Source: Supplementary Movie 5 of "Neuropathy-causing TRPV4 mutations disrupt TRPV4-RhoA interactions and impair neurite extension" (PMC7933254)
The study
The authors examine the relationship between TRPV4, a calcium-permeable cation channel of the cell surface that is mutated in some inherited neuropathies, and RhoA, a small GTPase that regulates the cytoskeleton, using cultured cells and flies.

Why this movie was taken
It is one of the live recordings made during drug stimulation of the channel. The cells are a human HEK293-derived line (T-Rex-TRPV4 WT) induced with tetracycline to express normal, FLAG-tagged TRPV4. They were kept in the TRPV4 blocker HC067, which was removed before treatment with the TRPV4 agonist GSK101 (100 nM). Left: normalized FRET (NFRET) of a RhoA biosensor in false colour; FRET is higher when RhoA is in its active, GTP-bound state (no colour scale is printed). Middle: biosensor distribution, by mVenus fluorescence (grey). Right: LifeAct-mCherry, marking actin (red). Confocal images every 10 s after GSK101; the printed clock (min:s) runs from 00:00 to 09:50. No scale bar is shown.

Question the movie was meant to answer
After the agonist is given, do the RhoA signal, the actin or the cell's shape change, and if so, when and where?

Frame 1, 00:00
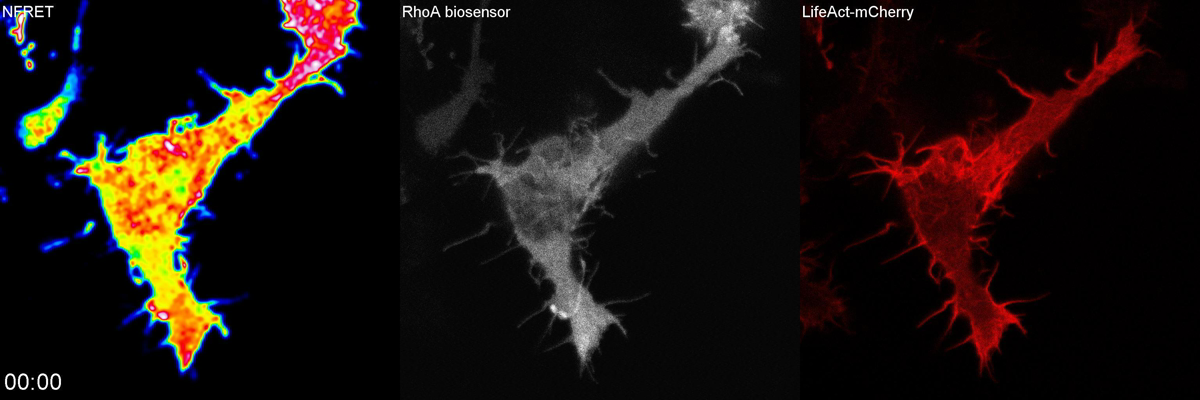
This HEK293-derived cell links a calcium channel to the machinery that sets its shape. TRPV4 in the plasma membrane, when opened, lets calcium in. RhoA cycles between an inactive GDP-bound form and an active GTP-bound form, switched on by exchange factors and off by GTPase-activating proteins. In many cells, active RhoA drives actin assembly through formins and myosin II contraction through ROCK. HC067 has kept the overexpressed channels quiet; with it removed, GSK101 should open them, testing whether that shifts RhoA activity and whether actin and shape follow.

At 00:00 the cell is still well spread, with a broad body drawn out into two long, tapering arms. LifeAct marks actin along the cell edges, in folds that look like ruffles on one side of the body, and in many thin spikes, probably filopodia mixed with retraction fibres. The biosensor fills the cytoplasm, with brighter spots near the tip of one arm. NFRET is patchy but broadly intermediate across the body, with small peaks at some edges, so some RhoA is probably already active. It is higher where the other arm meets a neighbouring cell, although thickness or sensor level could contribute. No rounding or blebbing is evident, making this the reference state for what follows.

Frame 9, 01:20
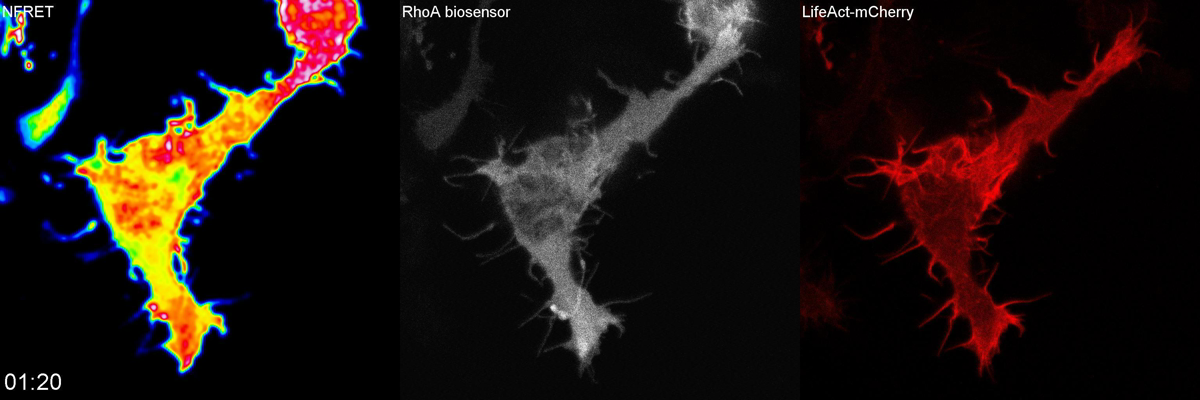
In the first 80 s the cell shows no cell-wide RhoA response: NFRET stays intermediate across the body and both arms, and the arms neither shorten nor round up. The body keeps its spread outline, so no strong contraction has begun.

Actin is still turning over locally. The LifeAct-marked folds on the ruffling side of the body rearrange and look somewhat more prominent, a small projection beside them lengthens, and thin spikes bend and shift. NFRET peaks persist beneath these folds but break up and move, while those along the opposite edge of the body weaken. This looks more like local redistribution than net activation, and overlapping membrane could contribute to the peaks at the folds.

In other HEK cells, TRPV4 agonists can raise calcium within seconds to tens of seconds. Calcium is not measured here, so residual HC067, slow agonist arrival or a delay between calcium entry and RhoA could all explain the quiet start.

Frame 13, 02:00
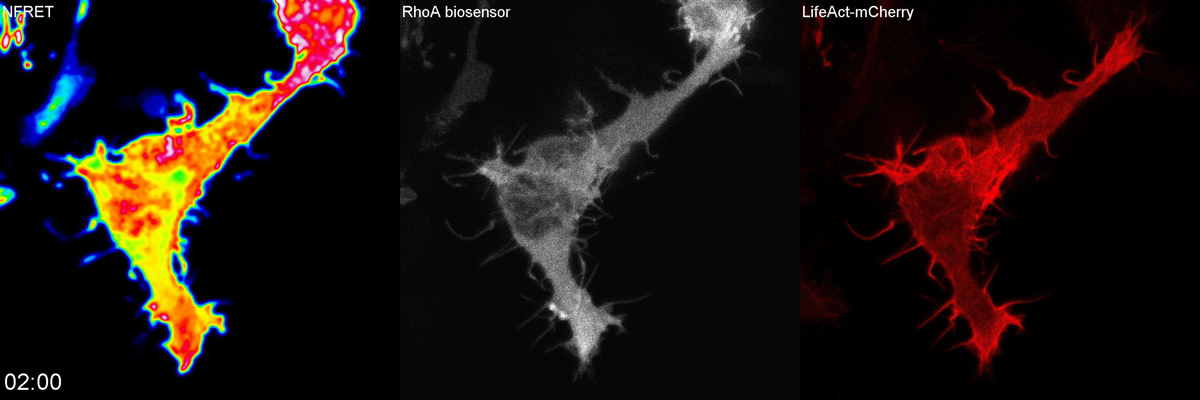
RhoA activity may be starting to rise in this cell, though the change is modest and patchy. NFRET climbs gradually through the arm that meets the neighbour and in spots across the body. Beneath the actin folds, separate peaks join into one longer peak, and small peaks reappear along the opposite edge, where they had earlier weakened. Calcium entering through TRPV4 could be engaging RhoA exchange factors, but tighter membrane folding could also raise the local signal.

The folds marked by LifeAct become more curved, outlining a rounded area of the body, and a faint rounded patch of biosensor appears and grows beside the hooked projection. That could be a thin ruffle or an early bleb. Both arms keep their length, so strong contraction has not begun.

A neighbouring cell's process behaves differently: its NFRET falls steadily while a faint margin spreads from its side. Thinning or leaving focus could explain this, so it need not mean RhoA inactivation.

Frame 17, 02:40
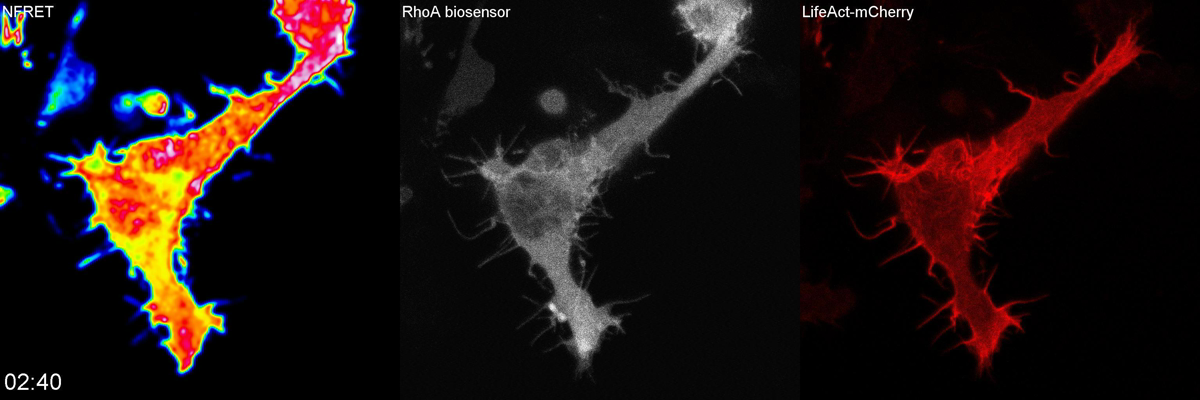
RhoA activity now rises across the whole cell, in its fastest climb so far. NFRET strengthens in the body, the spiky corner, both arms and beneath the folds, and a small peak at the edge opposite the folds becomes one of the strongest. Calcium-driven exchange factors would fit: in fibroblasts, raising calcium with an ionophore raises RhoA activity within minutes [PMC11548655].

The arm that meets the neighbour starts to respond too. Its splayed end narrows and LifeAct begins to resolve into lengthwise strands there, an early sign of bundling, while the thick actin bundle on the edge opposite the folds thins. Both arms still keep nearly their full length.

The faint patch beside the hooked projection becomes a smooth, round, biosensor-filled body with little LifeAct, and a smaller lobe appears beside it. This favours a bleb over a ruffle. No neck joins it to the cell in this plane, so its parent is unclear. The hooked projection meanwhile thins and fades.

The neighbour's process widens as its far tip draws in, leaving broken fibres, so that cell is truly reshaping.

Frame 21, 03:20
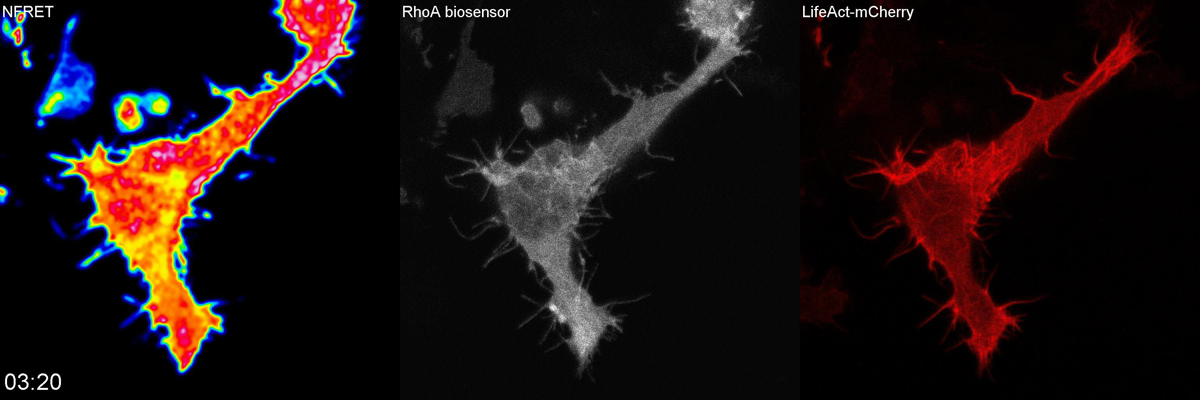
RhoA activity is still rising but more slowly, and the rise now reaches parts of the cell that had lagged. NFRET creeps up through the low zone in the middle of the body and down into the free arm, and the strong peak on the edge opposite the folds lengthens. Sustained calcium entry driving exchange factors might produce this, though no calcium signal is available to confirm it.

The cytoskeleton now follows. In the arm that meets the neighbour, LifeAct gathers into distinct lengthwise cables, and the arm's end becomes slimmer and leaves thin spikes at the contact, which look like retraction fibres. Bundled actin and withdrawal soon after the NFRET rise are what RhoA acting through formins, ROCK and myosin II would give, though neither was imaged. The free arm holds its length.

The two rounded bodies beside the cell trade places: the first shrinks and fades as its smaller partner fills with biosensor and elongates, which fits successive blebs of unclear parentage. Their NFRET follows their brightness, so it is weak evidence for RhoA activation. The neighbour's process regains NFRET near its tip.

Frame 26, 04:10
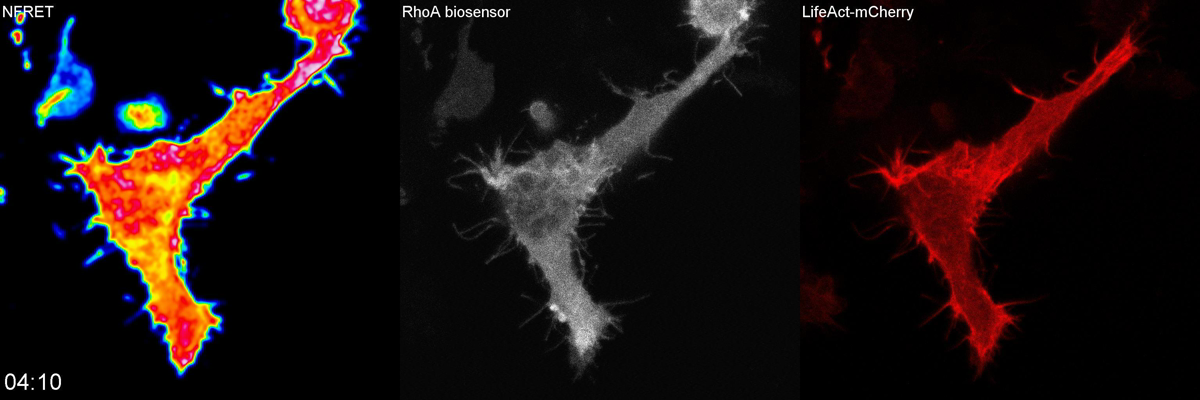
RhoA activity reaches its highest level in this cell at about 04:10. The last gains are at the spiky corner of the body, along the edge opposite the folds and in the middle of the body, which stays lower than the margins. In ionophore-treated fibroblasts RhoA activity also peaked near 4 min [PMC11548655], so the timing is plausible for a calcium response.

The arm that meets the neighbour is now retracting. Its actin-filled end draws back, its broad contact shrinks to a narrow neck, and several thin fibres are left stretched beyond it. LifeAct-marked cables run along this arm and become thicker and brighter toward the end, as contractile bundles would. Actin also thickens at the spiky corner. The free arm keeps its length, so the contraction is local. LifeAct in the neighbour is faint, so the receding actin belongs to the main cell.

Beside the cell, the smaller rounded body fades while its partner's NFRET strengthens; the partner then weakens as a faint lobe spreads next to it. This continued turnover supports blebbing, perhaps by a poorly seen cell. In the dim neighbour, a strip of higher NFRET lengthens near the tip.

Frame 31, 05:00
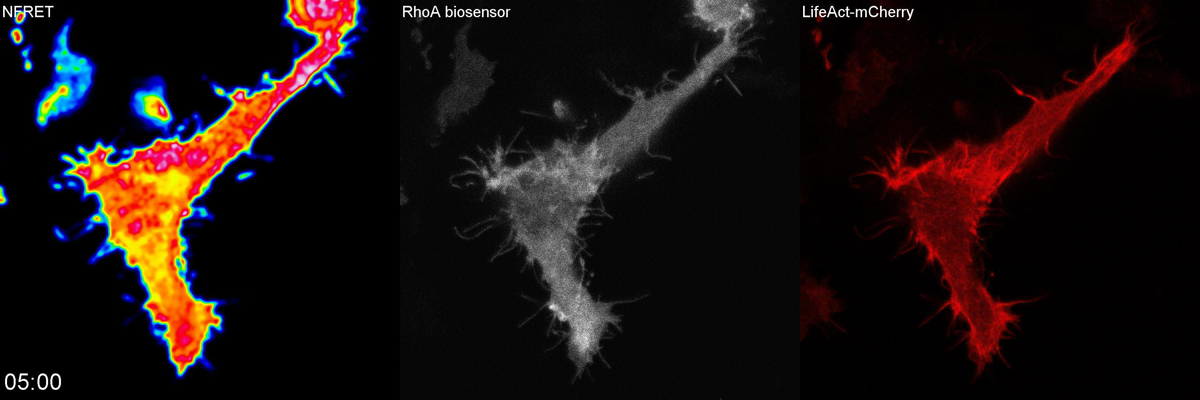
RhoA activity in this cell has stopped climbing and holds just below its peak. NFRET still strengthens in the arm toward the neighbour and stays strong beneath the folds, but the low zone in the centre of the body widens again. GTPase-activating proteins may now be offsetting exchange factors there. The biosensor also brightens in the folds, so stacked membrane could add to that peak.

Contraction is visible at two places. The arm meeting the neighbour keeps drawing back, and its contact is pulled out into a thin stalk beside a spray of retraction fibres, while LifeAct cables fill its end. The margin just below the spiky corner has also drawn inward, by roughly a tenth of the body's width since about 03:00, leaving the corner jutting out. RhoA-driven myosin pulling would explain both, but myosin was not imaged. The free arm holds its length.

The rounded body beside the cell shrinks, and its NFRET concentrates into a sharp peak on one side as its biosensor dims. In other cells, RhoA helps rebuild the cortex of retracting blebs, but LifeAct is faint there and a ratio from so little sensor is unreliable.

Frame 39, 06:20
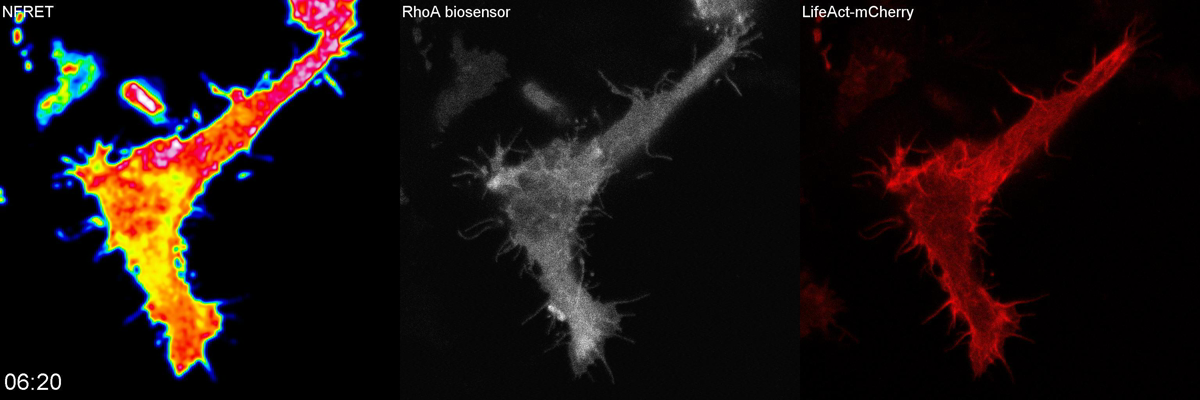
RhoA activity is now past its peak and becoming more polarized. NFRET stays high beneath the actin folds and in the arm that meets the neighbour, but declines gradually through the lower body and into the free arm, whose tip loses its strong peaks. GTPase-activating proteins may be outpacing exchange factors there. The unequal change argues against uniform bleaching as the whole explanation.

The two arms now do different things. The retracting arm loses its stalk of contact: by about 06:20 mainly a ragged set of fibres links its cable-filled end to the neighbour. The free arm starts to spread instead, as a thin sheet fills in between spikes on one side of its end. In other cells RhoA activity rises before retractions and Rac1 before protrusions [PMC8942371], so falling RhoA may be releasing this end; Rac was not measured.

Beside the cell, the rounded body did not keep retracting, so my link between its NFRET peak and bleb retraction looks weak. Two biosensor-filled lobes give way to one elongated body with very high NFRET and faint LifeAct. A patch in the dim neighbour also gains NFRET.

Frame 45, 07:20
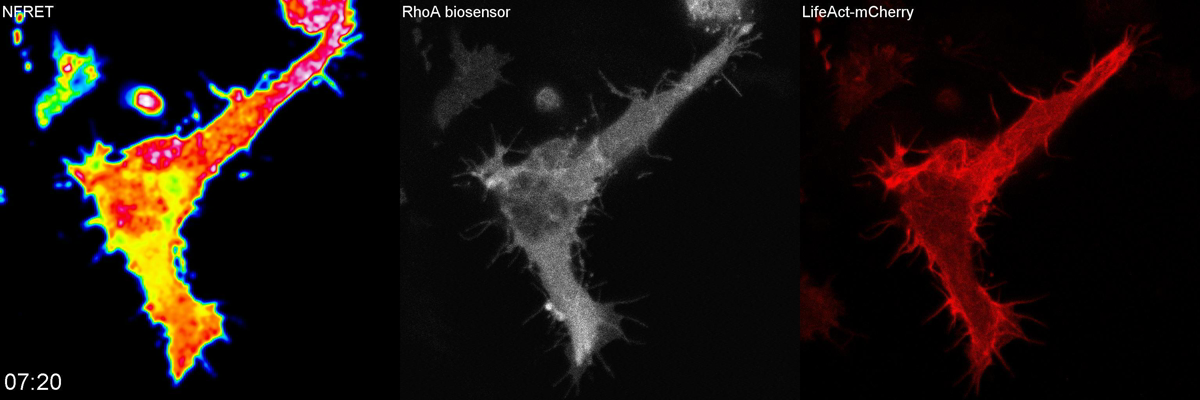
RhoA activity keeps falling, now about halfway down from its peak, and the fall reaches the inner part of the arm toward the neighbour while its outer part stays high. The central low zone deepens although biosensor remains plentiful there, so this is not simply missing sensor; GTPase-activating proteins may be outpacing exchange factors. The patch beneath the folds persists but shrinks somewhat. A small peak strengthens in the body where biosensor is dim, probably over the nucleus, so I trust that ratio less.

Contraction eases as the signal drops. The retracted arm barely shortens further in this minute; a gap now separates its end from the neighbour, crossed by fibres, one with a swollen tip, and its LifeAct cables remain bright. The margin below the spiky corner creeps back outward, and the sheet at the free arm's end broadens between its spikes, though that arm narrows slightly near the body.

Beside the cell, the elongated body rounds up over about 40 s and its NFRET peak becomes compact. This could be membrane tension rounding a bleb or detached fragment, or a changing optical section through a structure above.

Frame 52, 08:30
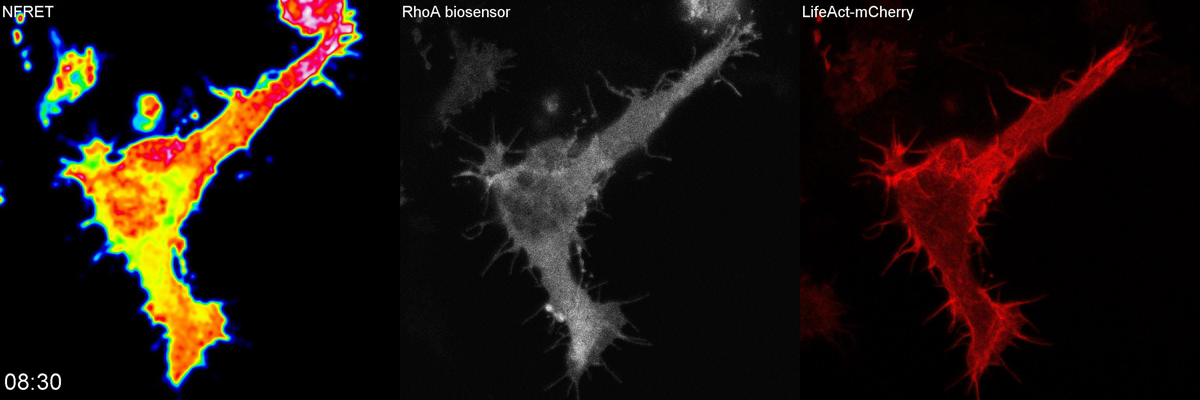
RhoA activity has eased back close to its starting level across the cell as a whole. NFRET beneath the actin folds falls and its brightest cores break up, the small peak over the probable nucleus fades, and the decline moves outward along the arm toward the neighbour, leaving only its end high. GTPase-activating proteins outpacing exchange factors would fit. The mVenus signal of the cell body changes little, so bleaching is an unlikely main cause.

The cell re-spreads where it had pulled in: the margin below the spiky corner is back to its fuller outline, and thin sheet forms between the corner's spikes and at the free arm's end. The other arm, however, starts to retract again, pulling back from its fibres with LifeAct cables still bright. Bundles already built may keep pulling after RhoA declines.

Beside the cell, the rounded body holds its very high NFRET until about 08:00, then loses both NFRET and biosensor as a faint lobe grows from its side nearer the cell. This fits renewed blebbing or a shifting optical section. In the dim neighbour, NFRET concentrates in the broad part as its narrow tip thins.

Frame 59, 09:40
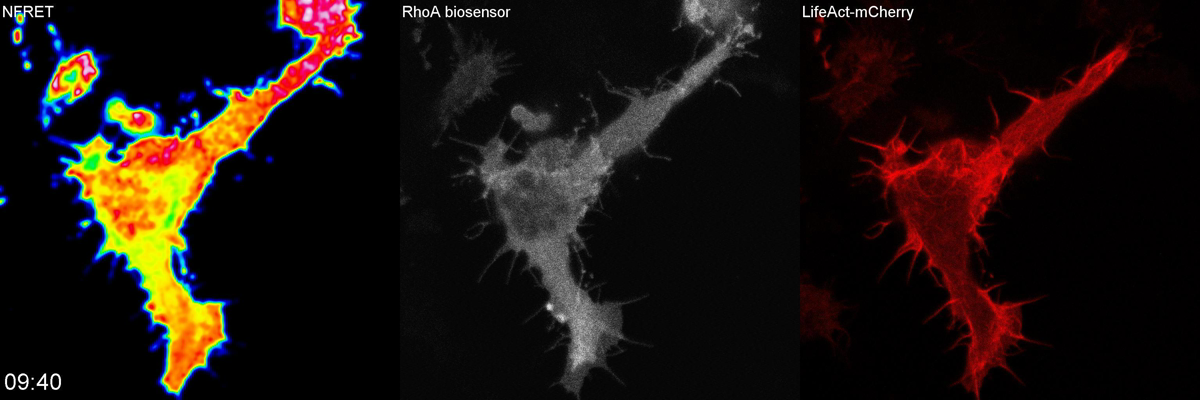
RhoA activity in this cell is levelling off at, or slightly below, where it began. The NFRET peaks beneath the actin folds fragment and shift, and the end of the arm that met the neighbour stays relatively high though weaker. Small further drops appear at the spiky corner, where thin sheet has spread, and along the central low zone. The dim neighbour's NFRET rises along its margins meanwhile, so bleaching alone does not explain the pattern.

The cell's two ends now move in opposite directions. The arm that met the neighbour retracts at its quickest pace yet, its tip drawn to a narrow, cable-filled point with fibres trailing beyond. The free arm advances, extending a rounded sheet at its tip and widening its fan. This amounts to a modest shift in polarity, not cell-wide rounding.

Beside the cell, the rounded lobes take turns. The nearer lobe fills and reaches very high NFRET as the farther one fades, then a new lobe swells from its side over about 20–30 s. Their visible joining at 09:40 supports serial blebbing over unrelated debris. The new lobe looks about as biosensor-rich as its partner yet has lower NFRET, so brightness alone may not set the ratio.

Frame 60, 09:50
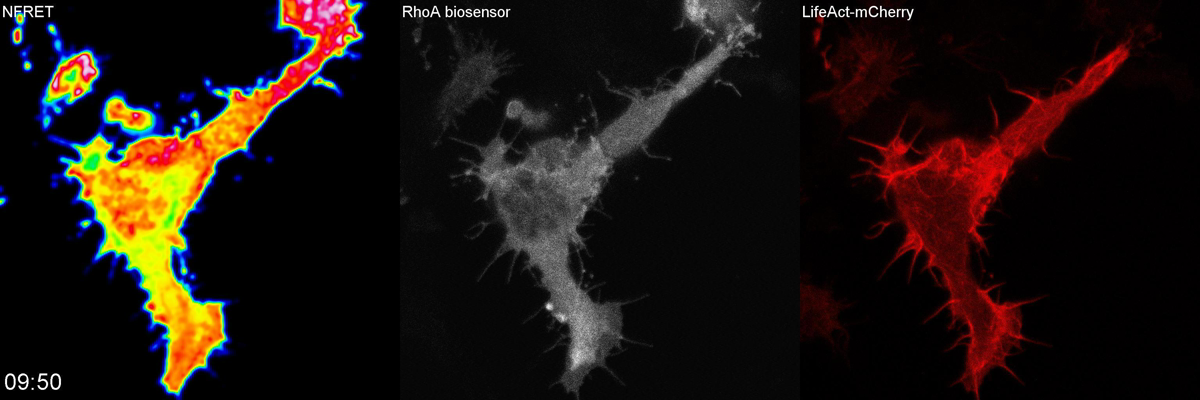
The main cell changes little over these last 10 s: NFRET keeps its pattern, LifeAct-marked actin barely shifts, the shortened arm stays drawn back from the neighbour with fibres trailing, and the free arm keeps its spread fan.

The paired lobes beside it change most. NFRET rises in the newer lobe while the older lobe's peak shrinks and its biosensor dims. The newer lobe becomes more compact, with a relatively bright biosensor rim. RhoA switching on at the membrane as a bleb stops expanding would fit. But the lobes are small, LifeAct there is faint, and a focus shift could also produce a rim.

Overall, this cell shows a transient, cell-wide rise in NFRET that peaks near 04:10 and subsides to about its starting level. Actin cables form in one arm as that arm retracts and leaves its neighbour, and the other arm spreads late, without whole-cell rounding. The order, RhoA first and then bundling and retraction, suits RhoA-driven contraction. Without calcium data or an untreated control, I cannot firmly attribute it to TRPV4.

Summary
TRPV4 lets calcium into the cell, and RhoA, cycling between GDP- and GTP-bound forms, controls actin assembly and myosin contraction in many cell types. The movie tests whether opening the channel moves RhoA and, through it, cell shape. At 00:00 the main cell was spread, with two long arms, actin folds and many spikes, and NFRET was already intermediate.

Little changed by 01:20. From about 02:00 NFRET rose across nearly the whole cell, was halfway up by about 02:30 and peaked near 04:10. It then fell gradually, lasting longest beneath the folds and in the arm toward the neighbour, and ended at or slightly below its starting level. Exchange factors followed by GTPase-activating proteins could produce this, but neither was seen. From about 02:40 LifeAct gathered into lengthwise cables in the arm toward the neighbour, and that arm narrowed and retracted: its contact shrank to a neck, then to fibres, leaving a gap by 07:20. The body margin below the spiky corner drew in between about 03:00 and 05:00 and later re-spread. The free arm spread a thin fan from about 05:30 and advanced late. Nearby rounded lobes, probably blebs of uncertain parentage, swelled and faded repeatedly.

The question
All three change, in a consistent order. RhoA activity probably rises first, cell-wide, from about 02:00 to 04:10, and then subsides. Actin follows, mainly as cables in the arm that meets the neighbour, from about 02:40 onward. Shape changes locally: that arm loses its contact and a small part of its length, leaving retraction fibres, while the body margin pulls in temporarily and the free arm spreads from about 05:30. The cell does not round up. Companion recordings of other cells with the normal channel, also given agonist, show a comparable rise and partial fall of NFRET, and one of them contracts clearly. That makes chance drift less likely, but they are not controls. Without calcium data, a pre-agonist baseline or an untreated cell, this movie alone cannot show that TRPV4 caused the changes, and membrane folding or thickness may contribute to local NFRET peaks.

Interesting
First, one arm retracts while the other spreads. The retracting arm keeps high NFRET longest and carries the cables; the free arm's end fans out as its NFRET falls. Uneven RhoA decay may let contraction win at one end and Rac-driven protrusion at the other. I am sure of the movements, unsure of the cause. RhoA and Rac biosensors, with and without HC067 or a ROCK inhibitor, would test it.

Second, the dim neighbour starts at intermediate NFRET, dips to its lowest near 02:30 as it draws in its tip and spreads a smooth sheet, then climbs to its highest by 09:50 as its outline turns spiky. Cells may respond at different times, perhaps because channel levels differ; thickness or focus could contribute. I have moderate confidence. Z-stacks of many cells with calcium imaging and later FLAG staining would separate these.

Third, the lobes beside the cell change places, and the newer lobe gains NFRET after expanding (09:40 to 09:50). RhoA may switch on as blebs stop growing. My confidence is low, because the lobes are small and LifeAct is faint. Fast volumetric imaging with a membrane marker, plus ROCK or myosin II inhibition, would test it.

